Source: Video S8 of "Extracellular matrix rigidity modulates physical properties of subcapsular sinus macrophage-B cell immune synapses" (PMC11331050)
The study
The authors culture subcapsular sinus macrophages (SSMs) from mouse lymph nodes and study how these cells display antigen, as immune complexes (ICs) held on the cell surface, to B cells, and what the SSM actin cytoskeleton does in this.

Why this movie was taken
It belongs to a set tracking single ICs on live SSMs given an actin drug or DMSO as control. This SSM was treated with mycalolide B, which severs and depolymerises actin filaments. Only the IC channel is shown: antibody complexes labelled with the dye Cy3B, loaded at low density so that single complexes can be detected. Contrast appears inverted, so ICs should be dark spots on a pale, noisy background. Actin is not shown, and no cell outline is marked. Raw wide-field epifluorescence, one plane focused on the dorsal membrane, 37°C, collagen I-coated substrate. One panel, 90 × 90 pixels at 110 nm (about 9.9 µm across). 20 frames per second; printed clock 0.00 to 24.95 s.

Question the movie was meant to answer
How do individual ICs on the SSM surface behave over time when the cell has been treated with mycalolide B?

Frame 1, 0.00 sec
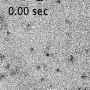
Subcapsular sinus macrophages (SSMs) line the lymph node sinus, where they catch antigen arriving in lymph and hold it on their surface for B cells to take. In other work, they capture immune complexes (ICs) through Fc and complement receptors and, being poorly degradative, keep much of this cargo intact outside the cell. An IC therefore moves as its receptors move. In many cells, cortical actin hinders membrane proteins by tethering them or by fencing off small patches of membrane; it also shapes ruffles and protrusions. Mycalolide B severs filaments and sequesters actin monomers, so this movie asks how receptor-held ICs behave once that scaffold is damaged: whether they stay confined, diffuse more freely, or lose a movement that actin was driving.

At the start, the macrophage carries a dozen or more sparse Cy3B-labelled ICs, well separated rather than gathered into one large cluster. Some are compact and strong; others are faint or smeared, probably because they carry fewer dyes, lie on membrane above or below the focal plane, or moved during the exposure. A few paired or elongated signals could be neighbouring complexes. One frame cannot reveal mobility, and with actin unlabelled, the extent of its disruption must be taken from the treatment.

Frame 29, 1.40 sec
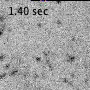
The ICs on this macrophage now separate into mobile and nearly stationary ones. One complex in the upper part of the field wanders about 1.2 µm sideways, and one in the lower centre covers about 1.4 µm, both in 1.4 s and along uneven paths. Meanwhile a strong complex right of centre and several along the left side hardly shift, so the whole cell has not drifted.

Differing directions and step sizes suggest receptors carrying the mobile ICs diffuse in the dorsal membrane rather than being pulled by a common flow. The stationary ones may be bound to many receptors, held by surviving actin or trapped in a membrane fold. Near the centre, several ICs come so close that their signals merge into an elongated streak at about 1.15 s and then separate again, more like a crossing than stable clustering, though identities are lost there. Whether mycalolide B freed the mobile ICs needs the DMSO control.

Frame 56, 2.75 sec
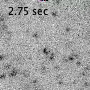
The macrophage still carries both IC populations, and the mobile ICs keep behaving like cargo on receptors diffusing in the membrane. Two complexes near the top of the field move in opposing directions: one ends about 1.2 µm lower after a meandering path, while its neighbour lingers until about 2.1 s, then moves about 1 µm upward. Neighbours parting like this argue against actin or membrane flow carrying them together. The strong complex right of centre and several along the left side still hold their places, so these attachments outlast the whole 2.75 s despite the drug.

Another IC, lower in the field, moves about 0.9 µm by 1.85 s to lie beside the lower-left anchors, then hovers within about 0.3 µm. Temporary trapping by residual cortex or a fold could explain that, but so could chance in a random walk.

Near the centre, two faint ICs about 0.7 µm apart have kept their places since the start, while other ICs pass over and beside them. The mergers there are therefore mostly traffic across an anchored pair, with no sign of a growing cluster.

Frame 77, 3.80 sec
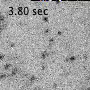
Four receptor-held ICs now roam the macrophage's upper and central membrane, each apparently on its own random walk. Over 1.05 s, one moves about 1.3 µm rightward and another about 1 µm left. A third leaves the centre and moves about 1.3 µm upward, mostly by 3.1 s, then lingers. The fourth descends until about 3.45 s, then turns back upward; that reversal is hard to square with steady transport. Two that come within about 0.7 µm at 3.60 s are about 1.3 µm apart by 3.80 s, so proximity has not bound them. Net displacements correspond roughly to 0.2–0.4 µm²/s, a crude estimate from conspicuous movers, and suggest little confinement here.

Lower in the field, one IC does the opposite and seems to become anchored. It had been hovering beside the lower-left anchors; at about 3.05 s it shifts some 0.5 µm to the end of their row and then stays within about 0.2 µm. A fold, surviving cortex or engagement of further receptors could hold it, although 0.7 s is still short.

The strong complex right of centre and several left-side ICs also barely shift, so actin damage has not mobilised every IC.

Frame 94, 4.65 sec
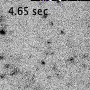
The receptor-held ICs in the upper membrane keep changing pace, alternating between local jitter and longer excursions, as random walks do even without traps. The topmost mobile IC and the one farthest right jitter, ending only about 0.3–0.4 µm from where they began. Between them, another drifts left until about 4.20 s, then reverses and moves about 1.2 µm up and right by 4.65 s. The fourth comes within about 0.6 µm of the rightmost IC at 3.95 s but ends nearly 1.9 µm away, so the meeting again produced no lasting bond.

A strong new IC appears at the left border by 4.50 s. It probably diffused in from neighbouring membrane, though it could have come into focus or landed from the medium.

At the centre, a strong IC that had come to lie on the anchored pair leaves after about 4.35 s and is about 1 µm below by 4.65 s, uncovering the pair unchanged. A visitor can thus linger at held complexes for about half a second without being caught. The IC newly docked at lower left has now held for about 1.5 s, and the right-of-centre and left-side ICs remain, so both states persist despite mycalolide B.

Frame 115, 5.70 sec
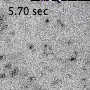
An IC low in the centre of the field now makes the longest excursion so far, as expected of receptors diffusing with little hindrance. If the linked signals are one complex, it moves about 2.2 µm up and left in 1.05 s, in uneven steps of roughly 0.4–0.6 µm with a pause around 5.35–5.50 s. Such a run can arise by chance in a random walk, and another mobile IC above it shifts only about 0.5 µm, so shared flow is unlikely.

The three upper ICs keep regrouping. Two come within about 0.6 µm at 5.00 s, lie about 1.2 µm apart at 5.20 s, and are close again from 5.35 s. Their identities may have swapped, and this proximity is not evidence of binding.

The strong left-border IC jitters at the edge and drops out of sight by about 5.60 s, probably by diffusing out of view, which favours lateral entry over a landing that stuck. The right-of-centre complex, the central pair and the left-side ICs, including the one that docked at lower left, remain held, so mycalolide B has still not mobilised them.

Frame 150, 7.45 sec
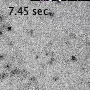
The receptor-held ICs on this macrophage still wander by what looks like free diffusion, and one long run now turns and stalls. The IC that crossed the centre climbs about 1.6 µm more, veering left until about 6.30 s and then right, but from 6.85 s it stays nearly in place and becomes fainter. The pause could be a brief trap or chance; the fading could be bleaching or a move out of focus.

At the left border an IC is visible again from about 5.75 s, is strong by 6.15 s, jitters there, then moves inward, about 0.8 µm in all, mostly after 6.85 s. With so short an absence it is probably the complex that had just left, and this gradual return again favours lateral diffusion.

The topmost mobile IC jumps about 0.9 µm between 6.00 and 6.30 s, while its two companions smear and can no longer be followed with confidence. At the centre a mobile IC moves away leftward and others pass, yet the anchored pair stays put. It, the right-of-centre complex and several left-side ICs remain held, so mycalolide B still leaves strongly anchored cargo beside mobile cargo.

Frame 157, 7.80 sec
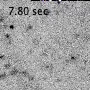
The left side of this macrophage now gains a second mobile IC, which again looks like receptor-held cargo diffusing in from neighbouring membrane. It sits at the border until about 7.50 s, then moves about 0.8 µm inward and slightly downward by 7.80 s, in successive small steps. That gives roughly 0.4–0.5 µm²/s, near the earlier crude estimate, though a single short run cannot exclude brief directed motion.

The strong IC that entered before it mostly jitters, ending only about 0.3 µm away. The two come within about 0.7 µm at 7.55 s but are about 1.1 µm apart at 7.80 s. Their different motions argue against common flow, and the approach leaves no bond.

The IC that had stalled and faded shifts about 0.5 µm upward and is sharp again at 7.75 s. Movement through focus or motion blur now explains its dimming better than permanent bleaching. The anchored central pair is faint but still in place, as are the right-of-centre, lower-left and newly docked ICs.

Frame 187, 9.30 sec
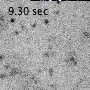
The receptor-held ICs in the macrophage's upper-left membrane still take random, reversing walks, and one carrier suddenly lengthens its steps. The strongest mobile IC moves about 1 µm, mostly upward, by 8.20 s, falls back by 8.55 s, then turns rightward and up again. Its step-by-step displacements fit roughly 0.2 µm²/s, within the earlier estimate, and its reversals weigh against steady transport. It is as intense as any anchored IC, so strong labelling does not predict immobility.

The IC that entered after it jitters until about 8.80 s, then apparently makes two steps of about 1 µm by 9.30 s, perhaps escaping a brief trap, though chance would suffice. A faint IC seems to climb about 2 µm from 8.30 s. Several ICs converge here, but remain separate.

The right-of-centre complex holds its place, with another signal beside it by 9.30 s, probably a passing neighbour. The central pair and the left-side ICs stay anchored too, so both mobility states persist despite mycalolide B.

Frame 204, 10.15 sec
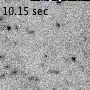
The receptor-held ICs in the upper membrane again meet and part without binding, each keeping its own pace, as independent diffusion predicts. The strongest mobile IC barely moves until 9.60 s, then falls about 1 µm and ends slightly to the left. The IC farther right does the opposite, making short, back-and-forth steps until about 9.70 s and then running right, about 1.3 µm in all. These diverging walks argue against a shared flow.

Two fainter ICs between them almost merge at 9.45 s and separate by 9.60 s, so their identities may have swapped. Another neighbour comes within about 0.6 µm of the strongest IC at 10.00 s, but they lie about 0.9 µm apart at 10.15 s.

The right-of-centre complex is compact again, supporting the earlier view that a passing neighbour lay beside it. It and the left-side ICs remain anchored. With less traffic at the centre, the stronger member of the held pair stands out and stays within about 0.3 µm. It has kept its place since the start, too long for chance at the mobile rate. Mycalolide B has therefore still not abolished strong anchoring.

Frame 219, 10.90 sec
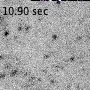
Receptor-held ICs across the upper membrane still diffuse independently, while a central IC stays firmly confined. The IC farther right drops about 1.2 µm by 10.50 s, reversing its earlier rightward trend, then lingers until 10.90 s. That fast run could be a chance excursion or a moment of less hindered diffusion; its abrupt end and change of heading weigh against sustained transport.

The strongest mobile IC slips only about 0.6 µm downward. Two fainter neighbours approach from roughly 1.6 µm to 0.8 µm apart, partly in opposing directions, but remain separate.

The stronger central IC again stays within about 0.2–0.3 µm, making almost 11 s near the same spot. An IC diffusing at the mobile rate would typically travel over 3 µm in that time, so trapping or multivalent binding is far likelier than chance. The right-of-centre and left-side ICs also hold. Confinement therefore persists despite mycalolide B, though surviving actin cannot be excluded.

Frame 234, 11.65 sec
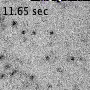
A receptor-held IC on the upper-left membrane goes from jitter to a rapid run, again as expected of a diffusing carrier. The strongest mobile IC stays within about 0.2 µm until 11.15 s, moves about 0.9 µm upward by 11.30 s, then drifts more slowly right. That fast step is roughly twice what the earlier estimate predicts, so brief release from a trap is possible, but a tail step of a random walk is also plausible.

Its two fainter neighbours widen from about 0.8 to 1.6 µm apart, then narrow to 1.2 µm, with no bond. The IC farther right now mostly jitters, ending about 0.6 µm away.

Low on the left, a mobile IC closes on the complex that docked there about 8 s ago, and by 11.40 s the two give one brighter, compact signal. The docked IC does not shift, so this looks like overlap at a held site, too recent to call binding. The stronger central IC, though at times dim, has held since the start. The right-of-centre and left-side ICs also remain anchored despite mycalolide B.

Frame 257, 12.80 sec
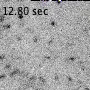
The receptor-held ICs in the upper membrane now travel with long, reversing steps, which suggests weakly hindered diffusion, perhaps faster for some carriers than my earlier 0.2–0.4 µm²/s. The strongest mobile IC rises about 0.7 µm by 12.05 s, comes back down and rightward by 12.40 s, then rises again. The IC farther right jumps about 1.1 µm between 11.85 and 12.05 s, over twice the typical step expected from that estimate, then zigzags.

The left of the two fainter ICs passes within about 0.8 µm of the strongest at 12.20 s, yet apparently ends about 1.8 µm left of its start, while its former neighbour moves downward. These diverging paths again argue against binding or shared flow.

The visitor at lower left moves off, leaving the docked complex in place and favouring brief overlap over lasting fusion. The central IC, though smeared around 12.20–12.40 s, is back in place, so it has held for almost 13 s, supporting trapping or multivalent binding. The right-of-centre and left-side ICs stay anchored despite mycalolide B.

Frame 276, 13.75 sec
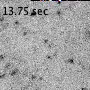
Four receptor-held ICs in the upper membrane all end farther right, the first hint of a shared bias, yet their timing still fits independent diffusion. The strongest dips, then works right and up until 13.60 s before falling back, ending about 1.4 µm away. The IC farther right moves about 1.3 µm, mostly upward and by 13.45 s, then jitters. The more central one makes most of its 1.2 µm shift by 13.10 s, whereas the upper-left one moves about 1 µm, mostly afterwards. Flow should carry neighbours in step, so chance is likelier. Their displacements give roughly 0.25–0.5 µm²/s, edging my first estimate upward.

The central IC stays within about 0.2 µm, having now held for almost 14 s amid this traffic, so trapping or multivalent binding looks increasingly secure. The right-of-centre and left-side ICs hold too.

Low on the right, an IC slips about 1 µm down and left by 13.30 s, reaches the lower border by 13.50 s and is gone by 13.60 s, so it probably diffused out of view. Meanwhile a strong IC enters at the lower-right corner by 12.80 s and creeps along that border, another sign of exchange with neighbouring membrane.

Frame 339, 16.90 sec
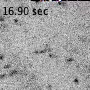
The receptor-held ICs on this macrophage still divide into mobile and held ones, and the mobile ones differ only modestly in pace. The strong IC at the lower-right edge lingers at the border until about 14.7 s, then ends about 1.2 µm inward after several reversals. Net displacement alone would give only about 0.1 µm²/s, but its step-by-step displacements after leaving the border fit about 0.15–0.2 µm²/s, just below the other movers. Doubling back, rather than a much firmer hold, explains much of its slow progress.

The upper-left IC also reverses. It goes about 1 µm left by 14.30 s, comes back, sinks to 15.85 s, then climbs about 1.3 µm by 16.40 s, yet ends within about 0.3 µm of its start if it is one complex. The rightward bias of the last interval does not persist, so chance explains it better than flow.

Another mobile IC moves left, then apparently down into a crowded central group, where identities blur. Beside it, the held central IC stays within about 0.4 µm, now for almost 17 s, strengthening the case for trapping or multivalent binding. The right-of-centre and left-side ICs also remain anchored despite mycalolide B.

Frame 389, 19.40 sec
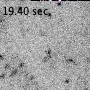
Mobile and anchored receptor-held ICs still share this membrane despite mycalolide B, and the lower-right carrier keeps diffusing near the low end of the mobile range. It shifts about 0.4 µm, hovers from 17.30 to 18.15 s, steps back, then moves about 1 µm left by 19.00 s. Its step-by-step displacements fit roughly 0.12–0.15 µm²/s, little different from the last interval; one track this long cannot show whether it is a distinct slower class.

Faster diffusion continues elsewhere. One IC apparently leaves the crowded centre and meanders about 2 µm toward the lower-left anchored group, ending about 1.1 µm from its nearest member. The upper-left IC runs right, perhaps 2.4 µm by 18.55 s, but a second IC comes close at 18.15 s, so they may have swapped.

The topmost IC, by contrast, holds within about 0.2 µm throughout, so anchoring also occurs in the region where many ICs roam. This points to local or receptor-level attachment. The central IC, crowded by passing neighbours, has held for over 19 s; the right-of-centre and left-side ICs also remain.

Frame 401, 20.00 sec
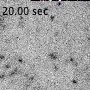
The receptor-held IC low on the right makes a quick run, without a clear change in its underlying pace. It barely moves until 19.70 s, then retraces part of its earlier leftward path, covering about 0.7 µm rightward in 0.3 s. That run alone would give about 0.4 µm²/s, but its individual steps are no longer than before, so several probably happened to line up. Release from transient hindrance is possible but not needed.

The IC that wandered from the centre turns upward from about 19.50 s, moving roughly 0.8 µm rather than joining the lower-left anchored group. That argues against simple capture there, although one IC did dock at that group's edge early on.

Passing ICs close in on the held central IC and the signals merge into one compact spot from about 19.70 s. The spot stays where the held IC was, so the simplest reading is a visitor on top of an anchor; overlap cannot show binding. The topmost, right-of-centre and left-side anchored ICs stay put despite mycalolide B.

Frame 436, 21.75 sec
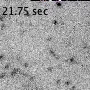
The receptor-held ICs in this macrophage's membrane keep reversing, so net displacement understates how far they travel. The strongest upper IC descends about 1.2 µm by 20.90 s, climbs about 1 µm by 21.45 s, then dips again, ending only about 0.6 µm from its start. A fainter one that passes within about 0.8 µm of it keeps moving down and left, so passing neighbours again share neither a bond nor a flow.

The low-right IC alternates runs of about 0.9 µm with a stall from 20.90 to 21.45 s, yet over the interval its displacements still fit about 0.2 µm²/s, as a random walk with a steady average pace can produce. The lower-left wanderer reverses repeatedly too, without being captured by the anchored group.

The bright central visitor moves off after about 20.3 s, and the held IC reappears within about 0.2 µm of its place, so the merger was overlap, not clustering. Passing ICs then draw the signal into a streak. The topmost IC stays anchored and broadens by 21.75 s as a neighbour approaches, probably just overlapping it. The right-of-centre and left-side ICs also hold despite mycalolide B.

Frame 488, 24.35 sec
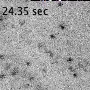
Receptor-held ICs again visit anchored complexes and move on, so the anchors behave as local attachments rather than as a trapping zone that catches whatever enters, even though one IC docked at lower left early on. The low-right IC climbs about 1.3 µm by 22.20 s and comes within about 1 µm of the right-of-centre complex by 23.05 s. It then apparently drops back, and at least one other IC, entering from the right edge by 22.70 s, also passes nearby. Identities blur in this traffic, but the anchored complex shifts no more than about 0.3 µm.

The strongest upper IC creeps about 0.6 µm by 23.05 s, then moves faster and reverses twice. Its net displacement gives roughly 0.25 µm²/s, within earlier estimates. Above it, two fainter ICs approach each other from about 24.0 s and by 24.35 s coincide as one compact signal; so late a meeting cannot show binding.

The held central IC stays within about 0.4 µm as the streak around it thins. The topmost IC narrows again without moving, supporting overlap with a neighbour, and the left-side anchors, including the docked one, persist despite mycalolide B.

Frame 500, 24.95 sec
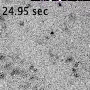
The receptor-held ICs end as they began, mobile and anchored side by side, and their final encounters again fit random walks. The higher of the two compact upper ICs smears by 24.45 s and gives way to two faint signals, about 1.5 µm apart by 24.95 s. Because two fainter ICs had just converged there, this is two passing complexes parting rather than one coming apart. The lower one shifts only about 0.4 µm, while a faint IC that waited until about 24.55 s moves about 1 µm to within 0.8 µm of it. At lower left, two wanderers close to about 0.5 µm, too late to tell whether they bind.

The topmost, right-of-centre and left-side ICs still hold, and the central one stays within about 0.2 µm. Anchoring on this drug-treated cell thus outlasts the 25 s recorded, perhaps through multivalent binding, folds or surviving actin. Whether the drug raised the mobile fraction or speed needs the DMSO tracks.

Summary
Subcapsular sinus macrophages hold ICs on their surface for B cells, and in other work this occurs through Fc and complement receptors. An IC therefore reports how freely its receptors move. On this mycalolide B-treated cell, mobile and anchored ICs were separable by 1.40 s and still coexisted at 24.95 s. Mobile ICs wandered and reversed, probably by diffusion: one crossed about 2.2 µm by 5.70 s, and the strongest upper IC was still reversing at 20–24 s. Some also entered and left the field. Step-by-step displacements of the longer mobile tracks mostly fit about 0.2–0.4 µm²/s, though faint, fast or brief visitors are missed. The low-right IC, at about 0.15–0.2 µm²/s until 21.75 s, was only slightly slower. Passing ICs mostly separated again, without visible lasting clustering. The lower-left, topmost and right-of-centre ICs stayed within about 0.4 µm, and a central IC was held from start to end, creeping about 0.6 µm. One mobile IC became anchored: it docked beside the lower-left group at about 3.05 s and stayed for the remaining 22 s. Multivalent binding, folds or surviving actin could explain anchoring.

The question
Individual ICs behave heterogeneously on this drug-treated cell. Many roam over microns along irregular, reversing paths that look like diffusion, while others stay almost in place. The movie answers the descriptive question clearly for the conspicuous ICs. It does so only partly for the whole population, because faint complexes and crossings break tracks. Comparing 0.00, 5.70, 10.90, 16.90 and 24.95 s shows the anchors persisting while other ICs rearrange around them; 4.65–5.70, 11.65–12.80 and 20.00–24.35 s show long or reversing movements. Whether actin loss raised mobility is not answered by this movie alone. In a companion movie of this study with actin visible (Video S9), nearly all ICs stay put: about 1% of tracked time is mobile, against about half here. That fits freer movement after actin loss, but its drug treatment is not marked and its IC density and noise differ, so it is not a matched control.

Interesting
1. Anchoring can begin during the recording. The docked IC was mobile before about 3.05 s and then sat at the end of a row of at least five lower-left anchors, which move by less than about 0.05 µm. Mobile ICs hardly ever entered the area among and beyond those anchors. They might mark a fold, residual cortex, a cell margin, or ICs stuck outside or inside the cell. Persistence is certain; cause is not. Membrane and actin labels, with an acid wash to strip surface ICs, would test this.

2. Other anchors creep. The right-of-centre complex ends about 0.4 µm left of its 5.70 s position, the topmost about 0.3 µm below its start, and the central IC about 0.6 µm to the right and slightly down, much of it between about 10 and 17 s. The lower-left group does not move, so this is not stage drift, and local membrane or cortex movement is likely. Confidence is moderate, since passing neighbours distort positions. Longer recordings with a membrane marker would help.

3. A patch about 1.4 by 2 µm between the central and right-of-centre anchors was never entered, although mobile ICs often ran along its left margin. It could be membrane out of focus, a gap or protrusion, or a surviving barrier. Confidence is moderate, because traffic on its right was also sparse. Volume imaging with membrane and actin labels would tell.

4. Brightness does not predict anchoring: at 10.90 s the strongest mobile IC matches or exceeds the anchors. Receptor engagement or local membrane may matter more than complex size, but dye number is only a proxy. ICs of defined valency, with receptor blockade, would test it.

